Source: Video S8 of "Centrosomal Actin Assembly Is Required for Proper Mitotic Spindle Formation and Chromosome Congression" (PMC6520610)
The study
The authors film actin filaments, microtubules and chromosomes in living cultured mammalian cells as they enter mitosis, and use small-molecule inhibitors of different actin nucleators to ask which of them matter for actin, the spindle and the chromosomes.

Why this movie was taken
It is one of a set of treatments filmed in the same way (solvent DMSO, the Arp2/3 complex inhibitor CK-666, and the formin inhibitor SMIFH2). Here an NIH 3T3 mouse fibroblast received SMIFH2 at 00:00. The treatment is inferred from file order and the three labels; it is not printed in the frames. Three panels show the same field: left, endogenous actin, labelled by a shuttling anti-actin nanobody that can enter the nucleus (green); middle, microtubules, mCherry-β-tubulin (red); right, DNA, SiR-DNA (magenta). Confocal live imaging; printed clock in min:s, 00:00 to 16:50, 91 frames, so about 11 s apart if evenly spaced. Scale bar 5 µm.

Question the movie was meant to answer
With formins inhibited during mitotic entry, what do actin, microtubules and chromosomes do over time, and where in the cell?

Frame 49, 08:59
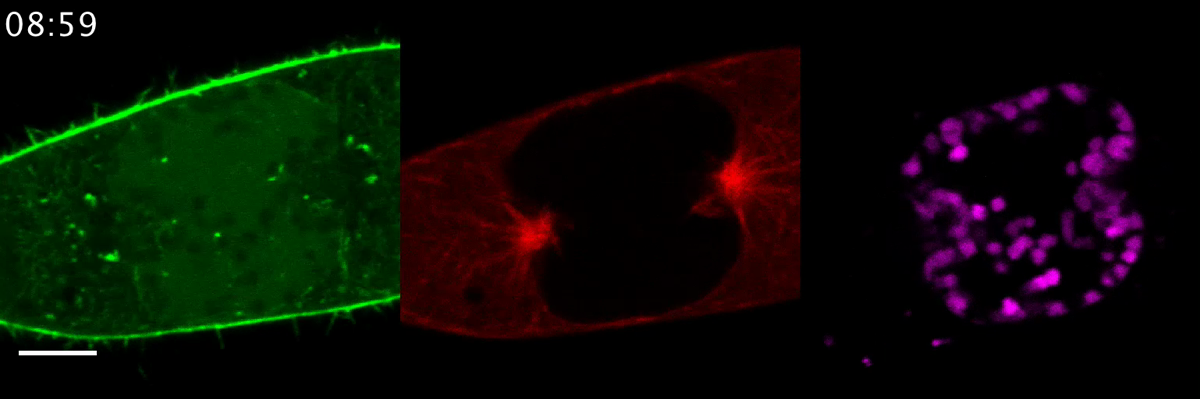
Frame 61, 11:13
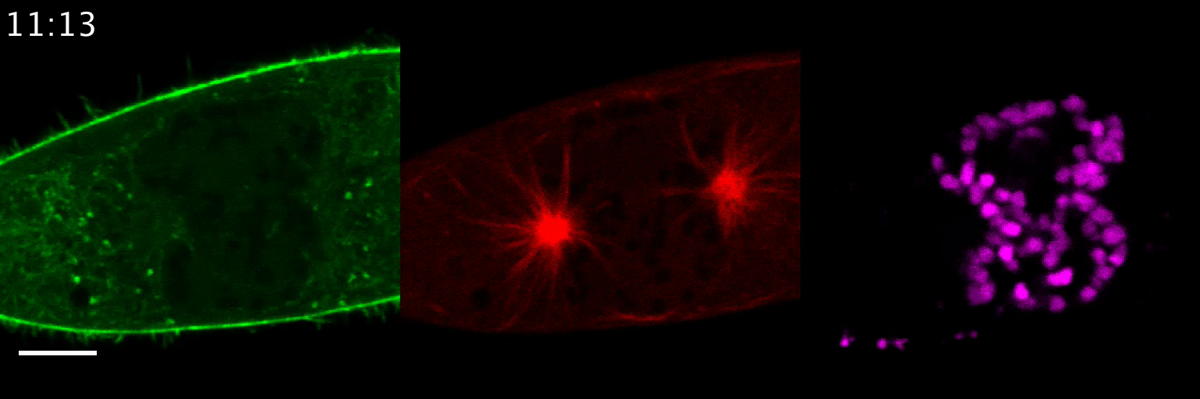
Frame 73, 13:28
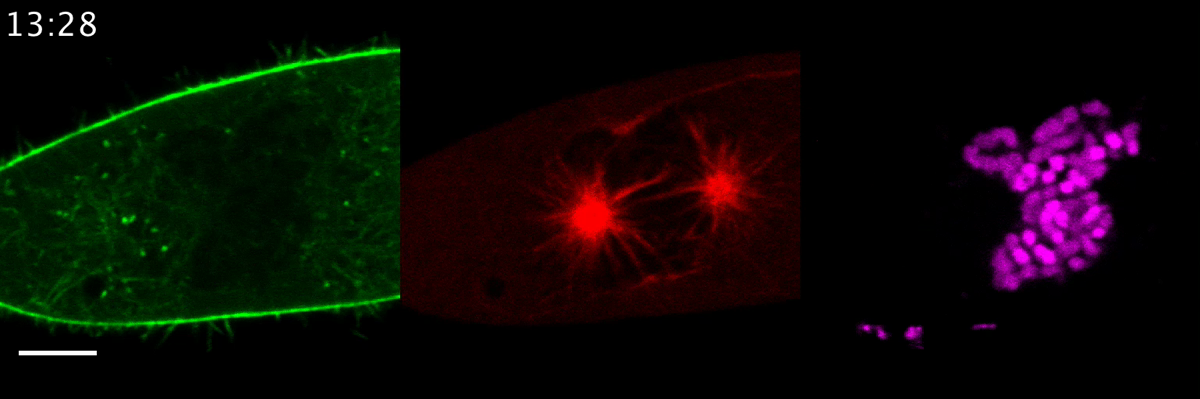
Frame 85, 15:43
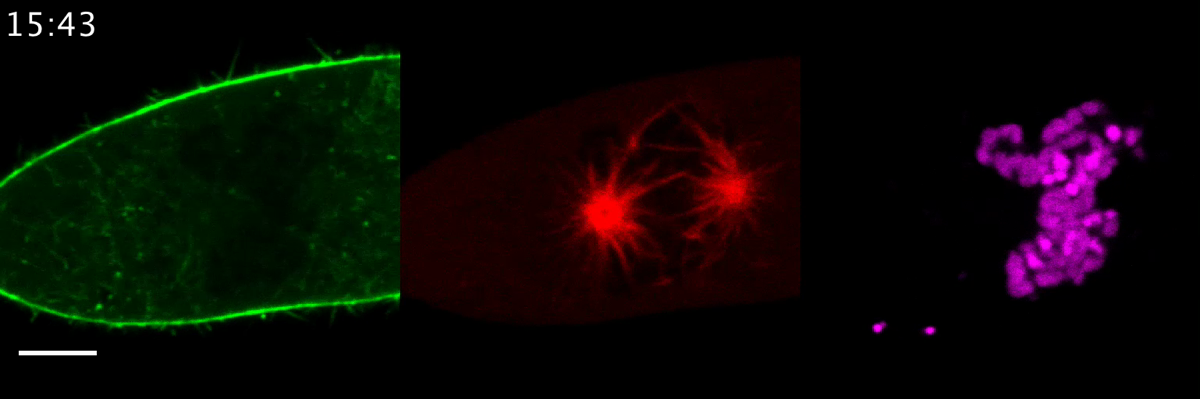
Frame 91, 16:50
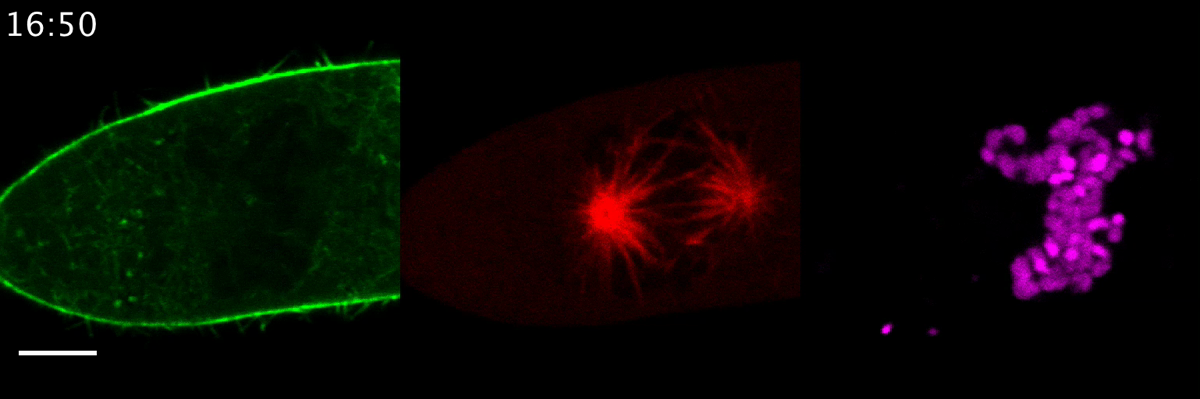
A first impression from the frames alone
One-sided, transient burst of cytoplasmic actin puncta and short curved tails around envelope breakdown. Actin puncta and fine mesh become dense on the tapered side from about 09:10, peak between 10:17 and 12:00, then fall back. Several structures late in the burst are curved or worm-like rather than round (around 11:58, 12:54 and 14:24). In other dividing cells, Arp2/3-dependent actin clusters sweep through the cytoplasm, and mitotic actin comets push organelles. This could be the start or one pass of such a wave, persisting with SMIFH2 present. A rival reading is that actin or nanobody released from the nucleus makes existing cytoplasmic actin easier to see.

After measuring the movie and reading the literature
Brief one-sided actin cloud after nuclear envelope breakdown
In one dividing mouse cell given a formin blocker, a fine actin meshwork on one side of the imaged slice brightened by about half for roughly two minutes soon after the nucleus opened and then faded; it may be one pass of an actin wave already known in dividing cells, but no travel could be shown.

What could not be tested comes first. Calling this a wave needs a moving peak, depth information, an organelle marker and proof that the drug worked. I tested movement: burst timing across tiles did not give a secure direction (p = 0.21 for mesh, 0.04 for raw signal, with non-independent tiles). The rest cannot be tested here.

What is seen, in 1 of 1 SMIFH2 cell, is real. On the tapered left side, actin climbs as tubulin enters the nucleus (9.0-10.1 min), peaks near 11.4 min and has gone by about 14 min. Median signal rises from 32 to 48 and small structures roughly double, while the right side of the same plane changes little. The left/right actin ratio goes from 1.0 to 1.37 and then to 0.88; the tubulin ratio shows no such rise. The peak is about five standard deviations above 44 earlier frames. Structures remodel faster during the burst.

The description needs narrowing. The burst is mostly fine mesh and short filaments; bright puncta rise only from about 6 to 9 per 10^4 px. Curved objects are isolated sightings at frames 64, 66 and 78 and do not show propulsion.

Several results count against a simple wave reading. Contrast scales with local brightness, which better labelling would also give. Chromatin sharpness drifts slightly. The CK-666 cell, in which an Arp2/3-driven wave should fail, has a smaller rise at the same stage with a similar fold change in mesh, though no dense cloud. Fixed prometaphase NIH 3T3 cytoplasm in Fig. 1A is full of F-actin mesh anyway. No clear repeat appears in 0 of 4 other actin movies, but DMSO and mmc3 show little cytoplasm.

I conclude that local transient actin assembly is likely (about 70%) and that a pass of the known mitotic actin wave is its most plausible identity (about 45%), which is inference. Nanobody release, or an actin layer crossing the focal plane, remain possible.

The paper does not report the event. All four data figures and the Methods were read: Fig. 3B omits actin and Fig. 3C measures centrosomes only. The nearest opened paper is PMC11076292. In interphase HeLa, SMIFH2 for an hour abolishes related actin cycling, so this cell is mildly interesting, but the drug may simply not have acted, and it also hits myosins. What is left as new is one example, at one stage, in one cell.

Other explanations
1. Nanobody or actin released from the nucleus makes existing filaments easier to see: about 12% as main cause, plausible contributor. For: timing; constant mesh/median; CK-666 rise at the same stage; Fig. 1A shows dense phalloidin mesh throughout prometaphase cytoplasm, so filaments exist to be revealed. Against: nuclear sAC is already 32 at 10.1 min, from 136 at 5.6; a diffusible probe should reach both sides (inference), but the right is nearly flat.
2. Focus, tilt or thickening brings an actin-rich layer into the slice: about 15%. For: one plane; tapered end rounds up; chromatin sharpness drifts. Against: tubulin left/right shows no matching rise, cortex sharpness steady. A layer rich in actin but not tubulin is not excluded.
3. Crowding of actin-decorated organelles as the nucleus retreats: about 8%. For: cytoplasm drifts right. Against: the signal fades in 2 min while the space stays open.
4. A SMIFH2-specific effect: about 5%, untested; one treated cell and a DMSO movie with little cytoplasm.
(1-4 sum with the non-wave part of the assembly reading.)

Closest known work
Nearest opened: PMC11076292 (opened, passages): mitochondrial actin wave, interphase HeLa data, summarising metaphase F-actin clouds and comet tails; Arp2/3- and FMNL1-dependent. Same: local transient actin cloud. Differs: labelled mitochondria, demonstrated propagation. Left as new: at most one NIH 3T3 example, just after envelope breakdown, 10-12 min after SMIFH2.
PMC5056443 (opened, passages): interphase HeLa actin cycling, about 14 min per circuit, abolished by CK-666 and 25 µM SMIFH2 for 1 h. Differs: interphase, longer exposure.
PMC6545563 (opened, passages): dynamic cytoplasmic actin in metaphase HeLa; Arp2/3/WASH actin burst at centrosomes in anaphase. Differs: stage and place.
PMC8121067 (abstract only): SMIFH2 also inhibits myosins.
NOT opened: Mitsushima 2010 (revolving actin cluster in mitosis; search did not return it) and Moore 2021, PMC7990722 (not in collection). These likely direct precedents are known only through citing papers.

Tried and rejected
First segmentation mixed nucleus into cytoplasm; replaced. Hot-spot tracking locked onto the lower cortex; discarded. My earlier suggestion of about 4 µm progression in 1.3 min came from selected rows and did not survive a tile-timing permutation test; withdrawn. Sliding-window ratio gave similar maxima for SMIFH2 (1.84) and CK-666 (1.83, at a crop edge), so it did not discriminate. Comet propulsion not claimed: too few objects at 11 s intervals.

